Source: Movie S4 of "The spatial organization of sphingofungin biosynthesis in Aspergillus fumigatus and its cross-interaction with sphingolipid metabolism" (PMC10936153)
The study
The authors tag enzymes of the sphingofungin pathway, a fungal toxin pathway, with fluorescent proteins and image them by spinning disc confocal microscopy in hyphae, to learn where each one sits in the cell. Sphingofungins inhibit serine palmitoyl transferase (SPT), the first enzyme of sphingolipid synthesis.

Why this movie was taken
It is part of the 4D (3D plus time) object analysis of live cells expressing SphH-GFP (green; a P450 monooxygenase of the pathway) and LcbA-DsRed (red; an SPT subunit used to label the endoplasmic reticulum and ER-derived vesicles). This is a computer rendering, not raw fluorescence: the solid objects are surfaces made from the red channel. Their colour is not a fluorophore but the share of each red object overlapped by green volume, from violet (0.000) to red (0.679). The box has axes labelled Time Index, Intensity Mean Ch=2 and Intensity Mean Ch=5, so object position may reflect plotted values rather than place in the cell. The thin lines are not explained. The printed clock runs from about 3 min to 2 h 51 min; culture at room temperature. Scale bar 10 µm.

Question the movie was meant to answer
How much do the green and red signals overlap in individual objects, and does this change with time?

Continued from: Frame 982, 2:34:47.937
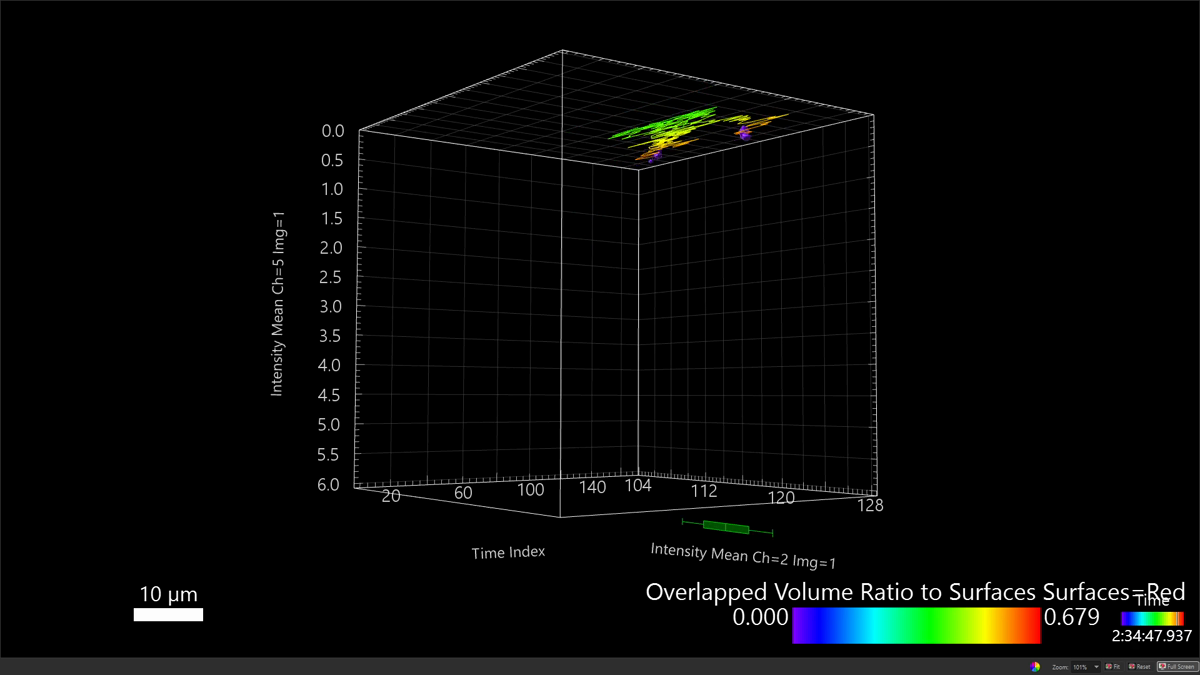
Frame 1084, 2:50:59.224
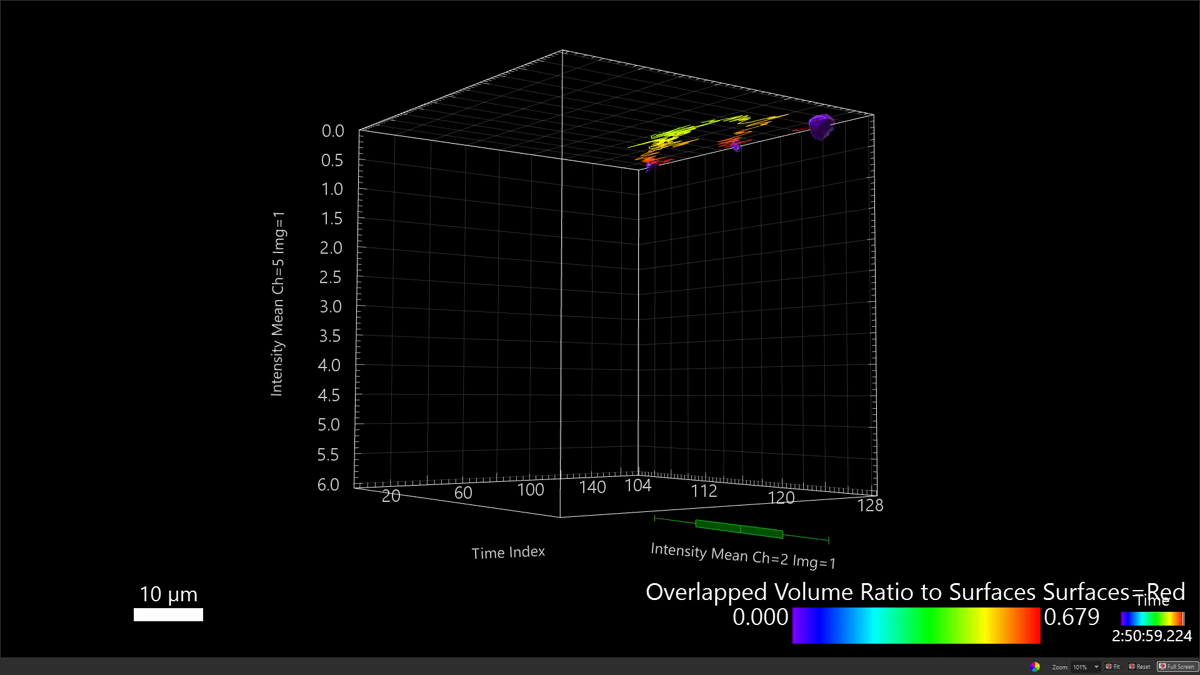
A large LcbA compartment without detectable SphH appears late, so the SPT-marked membrane is not simply fading away. The two small compartments remain compact and shrink further until about 2:46. At 2:47 a smooth, rounded body appears from one time point to the next, well above both in mean channel-2 intensity, and its outline grows at every time point, to more than twice its first area by 2:51, while the other two stay small.

If channel 2 is DsRed, this body is rich in SPT subunit, and the uniform marker bleaching I favoured at 2:34 cannot explain everything. Sudden appearance followed by steady growth suggests membrane moving into the imaged volume rather than new ER synthesis. ER clustering is possible; so is a vacuole that has taken up ER. Whole nuclei are taken into vacuoles by autophagy in A. oryzae, but EGFP fusions stayed visible in those vacuoles (PMC3004950), so acid quenching of GFP cannot be assumed. The rendering cannot distinguish these.

SphH overlap remains zero everywhere. Over the whole movie, SphH shared LcbA membranes unequally, peaked at about 0.68 near 14 to 15 min, and lost measurable overlap at about 1:44, with a few brief rebounds in between. Bleaching and true SphH loss remain unresolved.

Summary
*A. fumigatus* hyphae have a pathway for sphingofungins, which inhibit SPT, an enzyme they need for their own sphingolipids. LcbA-DsRed marks an SPT subunit in ER and ER-derived vesicles. SphH, a P450 of the toxin pathway, would be expected in ER membrane too. At 3 min SphH is already unevenly shared: some LcbA compartments have almost none, while two compact ones have about 0.43 and 0.52 of their volume overlapped. The highest share, about 0.68, comes at 14 to 15 min, and the SphH-free compartments stay near zero. Shares then fall unevenly. By 30 min SphH is largely confined to two compact compartments, at about 0.4 and 0.46. Small bodies with 0.63 at 51:36 and 0.47 at 1:07 each last one time point. At 1:15 one small compartment remains, near 0.1, and after 1:44 no measurable overlap is left. Some LcbA bodies outlast the overlap, but their visible area also falls several-fold between about 1:05 and 2:45, so both signals decline. SphH exit or turnover could explain the loss, but so could GFP bleaching or signal falling below threshold.

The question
The movie answers partly. SphH overlap differs strongly between LcbA objects, from near zero to 0.68, and changes with time. The frames at 3, 14 and 30 min show the spread, the peak and the fall; those at 1:15 and 1:45 show the decline to zero. The scores are read from the rendering, and only a few objects are visible at once. Some tracks break, so identities are uncertain. Channel-5 intensity rises and falls in proportion to overlap, so it is not an independent test of GFP brightness. The movie does not show whether the decline is biological, and zero overlap does not mean SphH is absent: in the raw recording of the same strain SphH-GFP dims, by different amounts in neighbouring hyphae, but still outlines ER at the end, and a companion rendering keeps SphH on several LcbA bodies to its last time point. The movie also cannot place the objects in the hypha, because their position follows plotted values.

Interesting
1. Some LcbA compartments lack SphH from the start. The enzyme may be sorted into ER domains or vesicles, perhaps separating toxin synthesis from its target; the raw recording also shows small LcbA bodies with little SphH. Moderate confidence in the difference, low in its purpose. Test with higher-resolution imaging, an independent ER marker, and swapped fluorophores.

2. From 3 to about 21 min, the large lobed compartment's SphH share falls whenever its outline spreads and rises when it becomes compact. SphH-poor ER may join and leave it. But the estimated overlapping volume shrinks with the compartment too, so an LcbA outline drawn in around a SphH-bearing core would look the same, and the brief high shares at 51:36, 1:07 and 1:18 also come from small outlines. Low confidence in the membrane exchange. Test with FRAP and raw intensities at fixed thresholds.

3. A rounded, SphH-free body with high channel-2 intensity appears at 2:47 and more than doubles in outline by 2:51. If channel 2 is DsRed, it could be clustered ER, or ER taken into a vacuole, although EGFP fusions stay visible in *A. oryzae* vacuoles (PMC3004950). Low confidence, as it may have entered the imaged volume. Test with a vacuole dye, a pH-stable tag and an autophagy mutant.

